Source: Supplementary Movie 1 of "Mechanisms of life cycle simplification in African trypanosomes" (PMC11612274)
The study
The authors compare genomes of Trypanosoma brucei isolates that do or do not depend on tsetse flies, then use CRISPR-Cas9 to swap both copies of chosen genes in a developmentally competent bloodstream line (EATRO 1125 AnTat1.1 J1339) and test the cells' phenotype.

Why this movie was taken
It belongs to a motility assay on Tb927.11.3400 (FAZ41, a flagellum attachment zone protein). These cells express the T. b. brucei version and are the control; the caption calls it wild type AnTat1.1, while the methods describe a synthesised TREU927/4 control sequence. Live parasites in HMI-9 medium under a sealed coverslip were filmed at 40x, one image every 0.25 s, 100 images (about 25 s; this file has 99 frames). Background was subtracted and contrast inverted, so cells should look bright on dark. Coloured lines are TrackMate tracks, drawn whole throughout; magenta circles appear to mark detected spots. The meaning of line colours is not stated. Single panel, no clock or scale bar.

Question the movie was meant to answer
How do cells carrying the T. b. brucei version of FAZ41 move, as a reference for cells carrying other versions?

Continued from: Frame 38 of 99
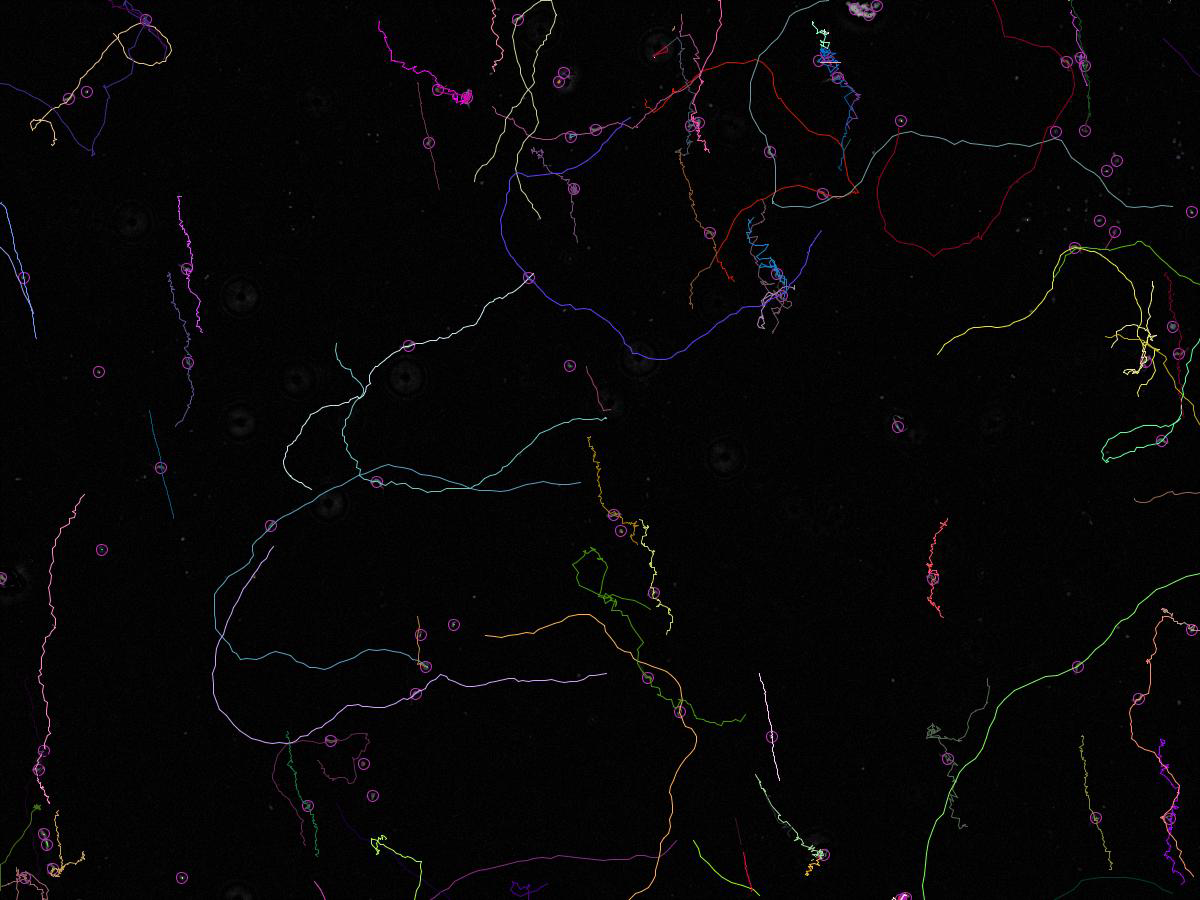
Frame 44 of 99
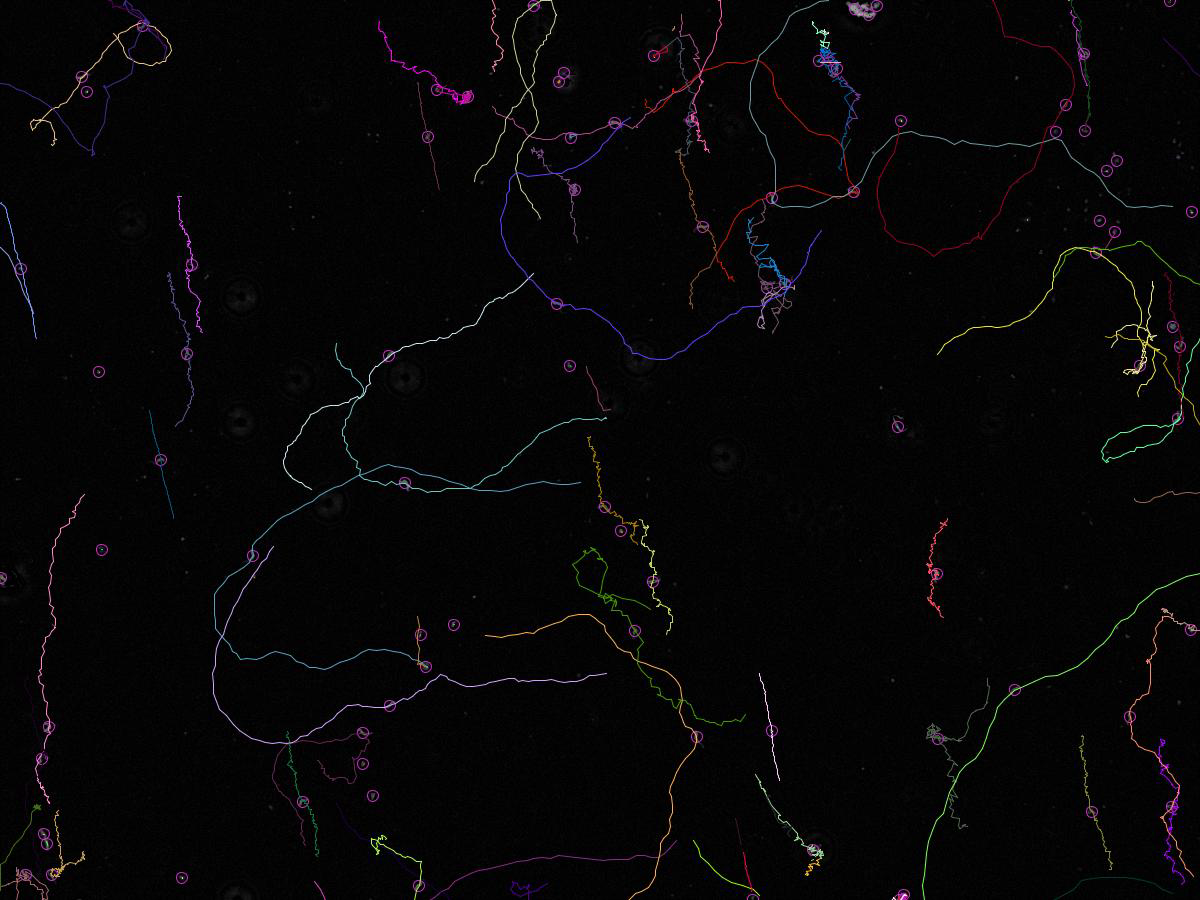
The parasite that had gained thrust after passing its neighbour now loses it: after about four seconds of even swimming it nearly stops within the last half second, at a sharp corner in its path. Its run was therefore sustained but not permanent, and the stall probably marks the start of a reorientation, through base-to-tip waves, an asymmetric beat or a tilt out of focus.

Just below the centre of the field, a ragged cell does the opposite. Having crept along while a swimmer passed it, it now advances about seven times the drift distance in 1.5 s, in uneven steps with sideways shifts, while a neighbour swims the opposite way, against the drift, along a smoother path. The ragged cell is not simply tumbling: its forward waves may be broken up by pauses or base-to-tip waves, or large body bends may displace its detected centre.

The cell that turned sharply still holds nearly six times drift speed. In contrast, a close pair of jittery cells in the upper part of the field shifts back and forth without lasting progress, so any beating there yields little net thrust.

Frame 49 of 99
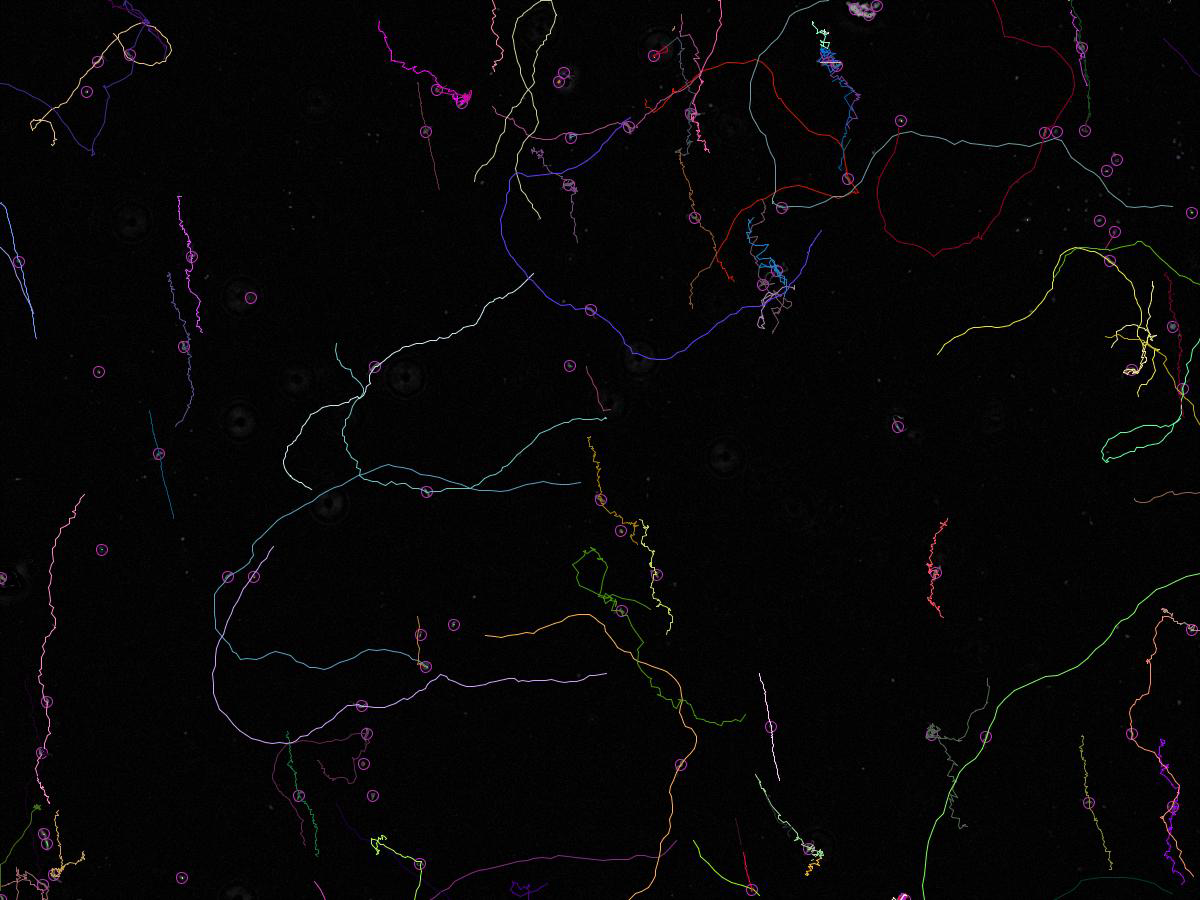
Reorientation again costs these parasites speed. In the upper part of the field, two cells sit at sharp corners in their paths. One is the cell that earlier gained thrust beside its neighbour: it stays almost still for about 1.25 s in all before moving off on a new heading, with the current. The other arrives against the drift, pauses for about half a second and then leaves across it. Each nets less than three times the drift distance, while straight swimmers cover about six times. This supports the slow-turn-run pattern, perhaps because base-to-tip waves or an asymmetric beat briefly replace forward propulsion. In other work, a brief phase of base-to-tip beats interrupted forward swimming in a related trypanosome and left it on a new course (PMC4752354). Tilting out of the focal plane remains possible here.

Elsewhere thrust is sustained. The cell that turned sharply earlier keeps more than six times drift speed, and the fastest parasite, toward the lower right, covers about ten times the drift distance while heading against it. The ragged cell still progresses, but at about four times drift rather than seven. The jittery pair is carried along at about the pace of the fluid.

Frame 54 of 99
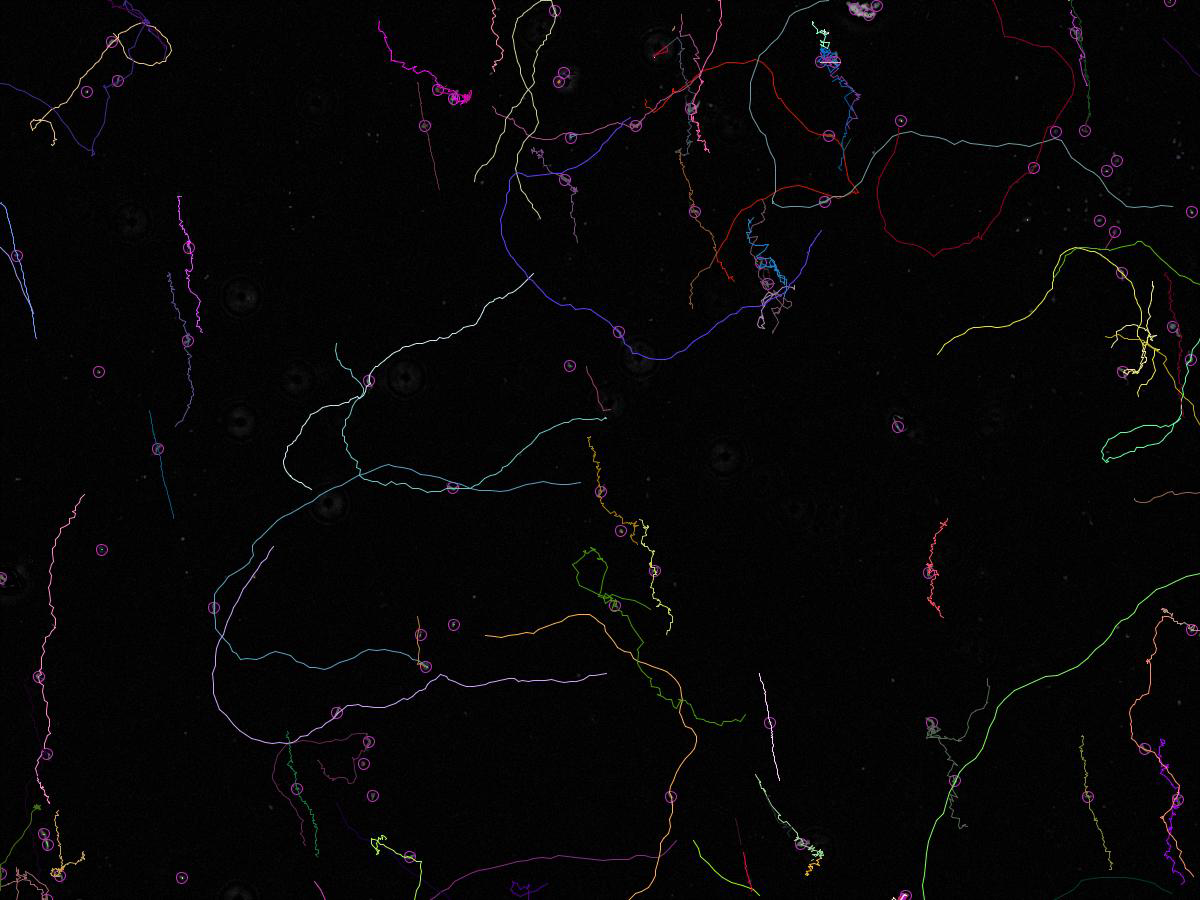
The two upper parasites that slowed at sharp corners have recovered productive swimming. Over this 1.25 s each covers roughly nine or ten times the drift distance, up from less than three. One heads across the drift, so its new speed must come from its flagellum; the other moves partly with the current, but drift explains only a small share. These are further examples of the slow-turn-run pattern, probably a return to dominant tip-to-base waves once the cell has reoriented. A tilt back into the focal plane could still exaggerate the recovery.

The ragged cell just below the centre does the reverse. It falls from about four times the drift distance to about twice, near a tangled stretch of its path, so its thrust is intermittent and perhaps entering a reorientation. The earlier sharply turned cell, the hairpin cell and the fastest parasite all keep swimming, while the jittery pair merely drifts. Control cells therefore differ in how long they sustain thrust, as well as in speed.

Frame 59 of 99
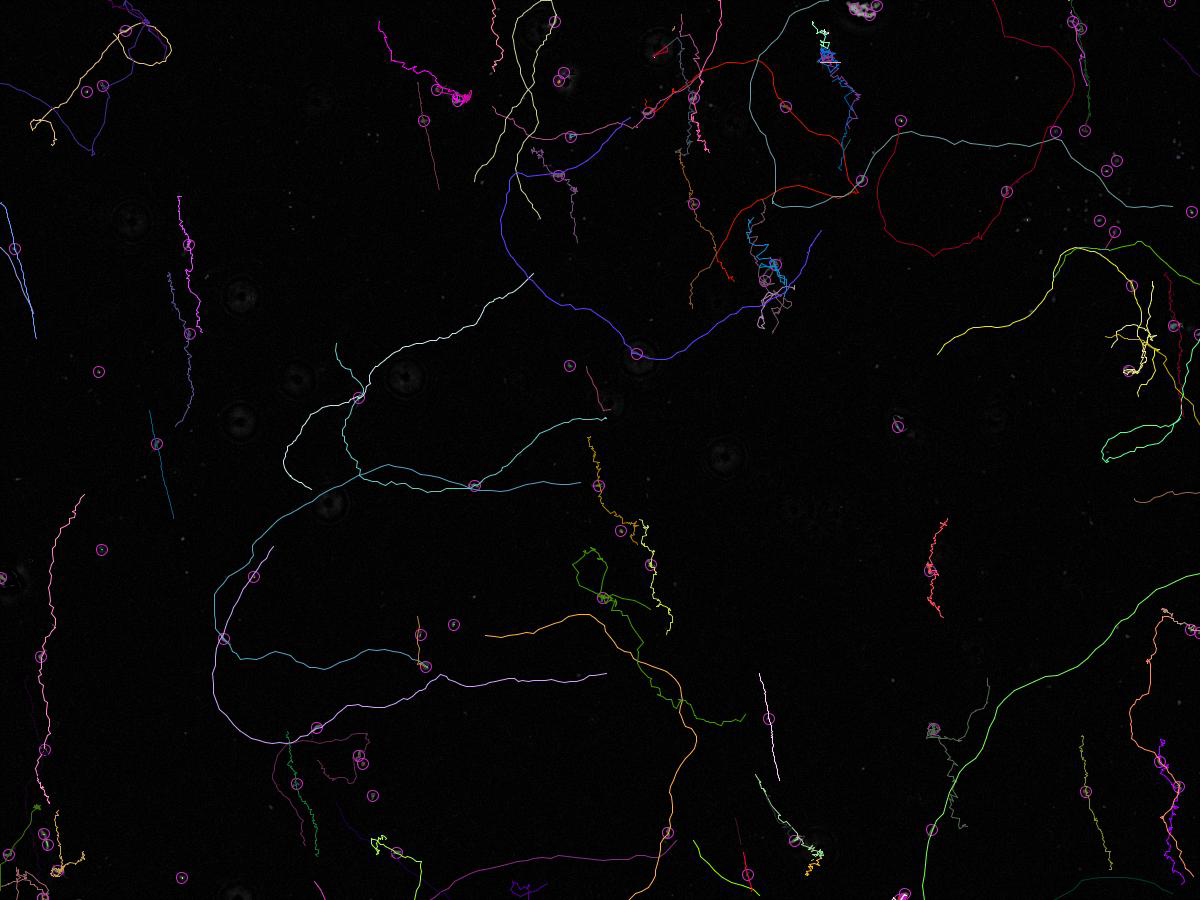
The cells that reoriented have returned to sustained propulsion. Of the two upper parasites that had paused at corners, one covers about nine times the drift distance and the other about eight, both in fairly regular steps. Five more steps at this pace make a brief refocusing effect less likely and favour a lasting return to forward-propelling waves.

Curved swimming keeps much of that thrust. The cell that turned sharply earlier rounds a broad bend against the drift at about five times its speed, though its steps shorten toward the end. Another, entering a wide loop at the upper right, advances at about seven times drift. Steady curvature probably reflects a persistent bias in the beat or hydrodynamic interaction with the glass, unlike the near-stops at sharp corners.

The ragged cell recovers only modestly, to roughly three times drift, part of that carried by the fluid. The hairpin cell swims to the field's edge, so its run will be cut short by the view rather than by the cell.

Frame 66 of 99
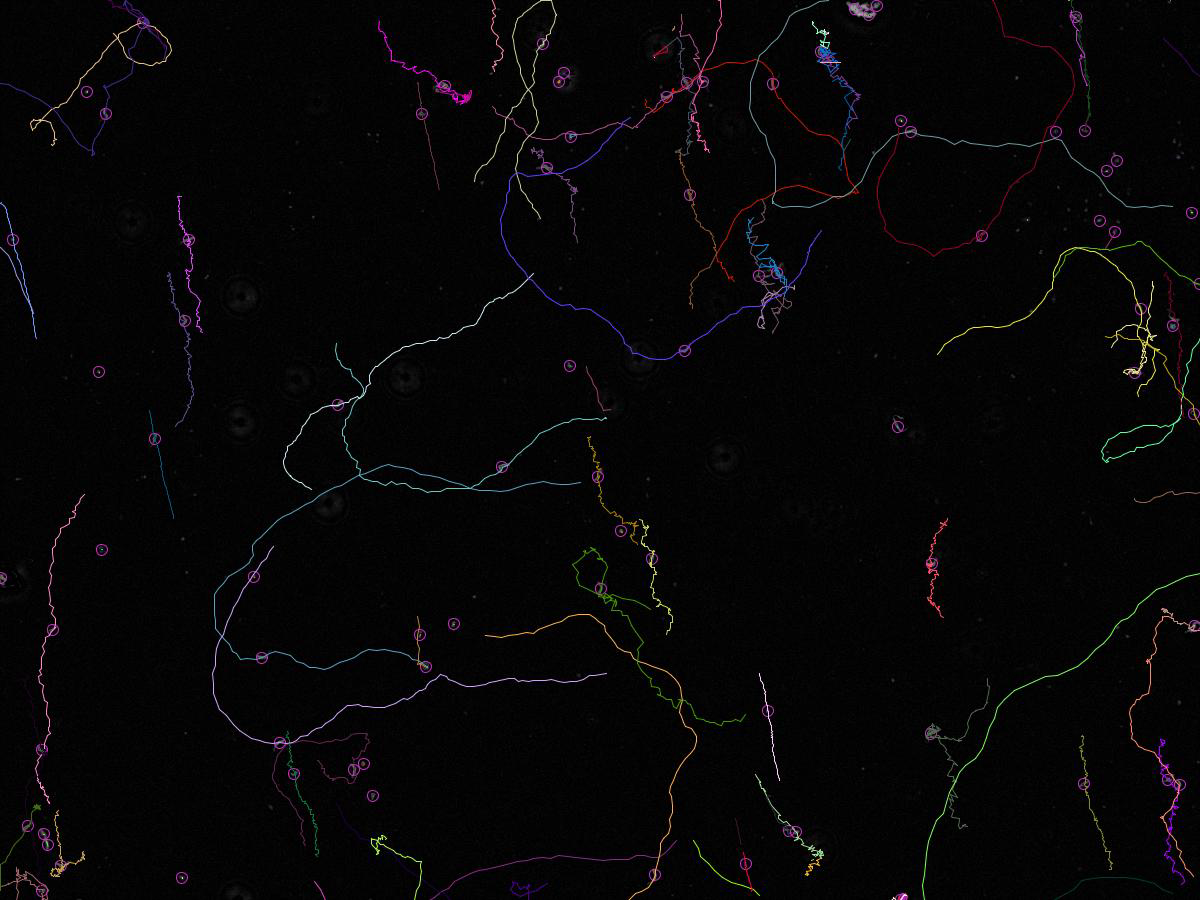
The two upper parasites that recovered after sharp corners now diverge, so restored thrust does not last equally long in each cell. Over 1.75 s one advances through nearly even steps at about ten times drift speed. The other, the cell that earlier gained thrust beside its neighbour, drops within half a second to about a third of its pace, nearly stops for a moment, then slowly lengthens its steps again, averaging about four times drift. It makes no sharp turn while slow, so thrust can lapse without a reorientation. Weak or asymmetric beating, a brief touch on the glass or a tilt could each explain it.

Broad curvature remains compatible with strong swimming: the wide-looping cell holds about seven times drift while heading against it. The earlier sharply turned cell clears the bottom of its bend at about seven times drift, so its shortened steps were temporary.

The ragged cell drops back to little more than drift, so its modest recovery did not last. The jittery pair still only drifts, and the fastest lower-right cell is no longer detected, having swum to the edge of the view.

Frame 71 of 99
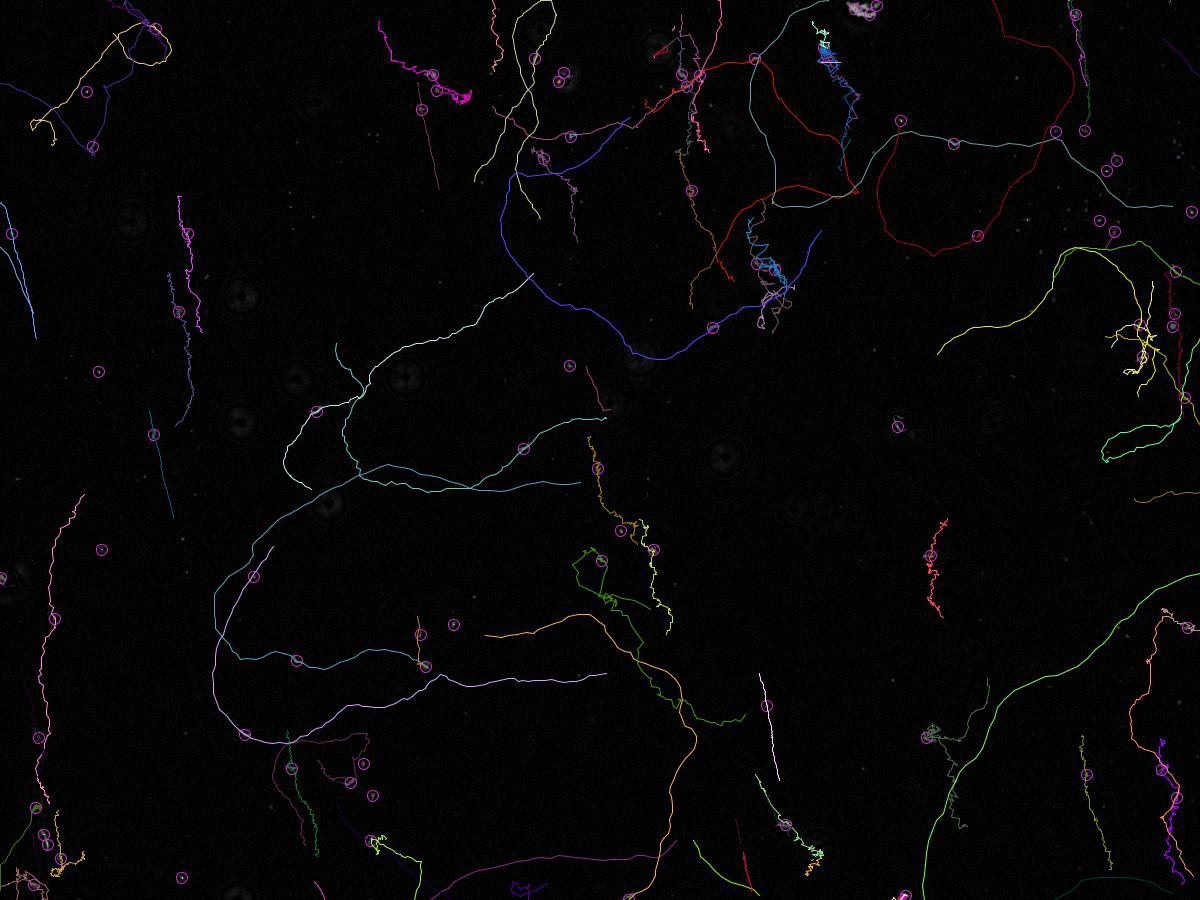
Thrust fades in one curving parasite and returns in another, showing how changeable propulsion is within this control line. The wide-looping cell, until now a strong swimmer against the drift, almost stops for 1.25 s partway round its curve. Broad curvature therefore does not guarantee steady thrust; its beat may have become unproductive, or it may have touched the glass or tilted out of the focal plane.

The ragged cell instead leaves its tangled stretch and covers about six times the drift distance. Part of that is carried by the current, and its last two steps shorten, so forward-propelling waves have probably resumed but only intermittently.

The upper parasite that had nearly stopped keeps speeding up, averaging about six times drift, and reaches its bend at close to its old pace; its lapse and its turn are separate events. Its partner keeps near-even steps at about nine times drift, and the earlier sharply turned cell swims on at about seven, now partly with the current. The jittery pair shifts no faster than a weak mover.

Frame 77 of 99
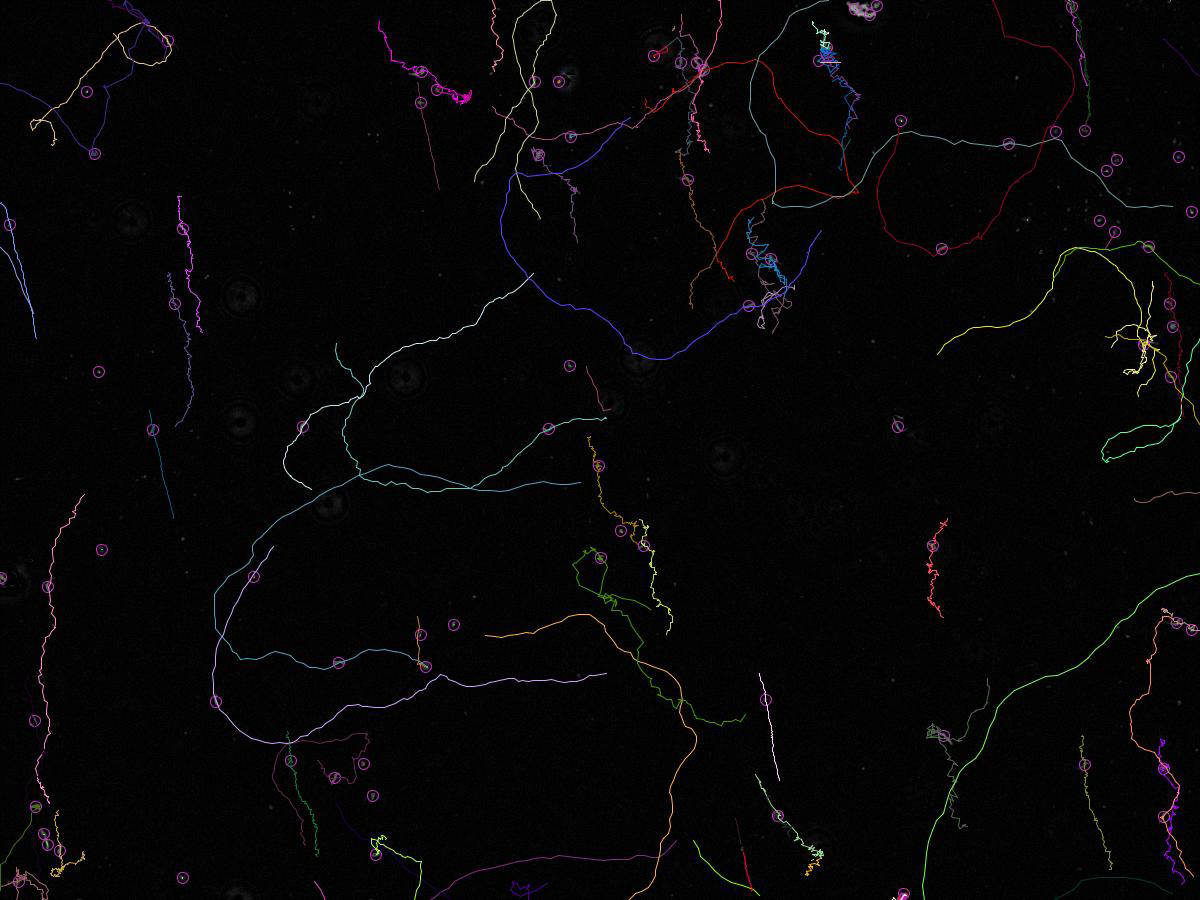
The wide-looping parasite regains thrust, so its near-stop was temporary rather than motor failure. Its steps lengthen progressively, roughly doubling over 1.5 s, and it covers about six times the drift distance, mostly across the current. That build-up fits productive forward waves returning after weak or asymmetric beating, though gradual release from the glass or a tilt back into the focal plane remains possible.

The upper parasite that had reached its bend comes through it at about eight times drift, so it reorients without a full stop, and then meets a slower swimmer crossing its path. Its partner keeps a similar pace. The earlier sharply turned cell still swims at about seven times drift, and passes well clear of the jittery pair.

The ragged cell has stalled again, netting less than drift; brief adhesion or weak beating against the flow could explain this. Near one edge, a slower swimmer moving against the drift reaches a jittery cell and their detections merge, so contact or overlap now complicates telling them apart.

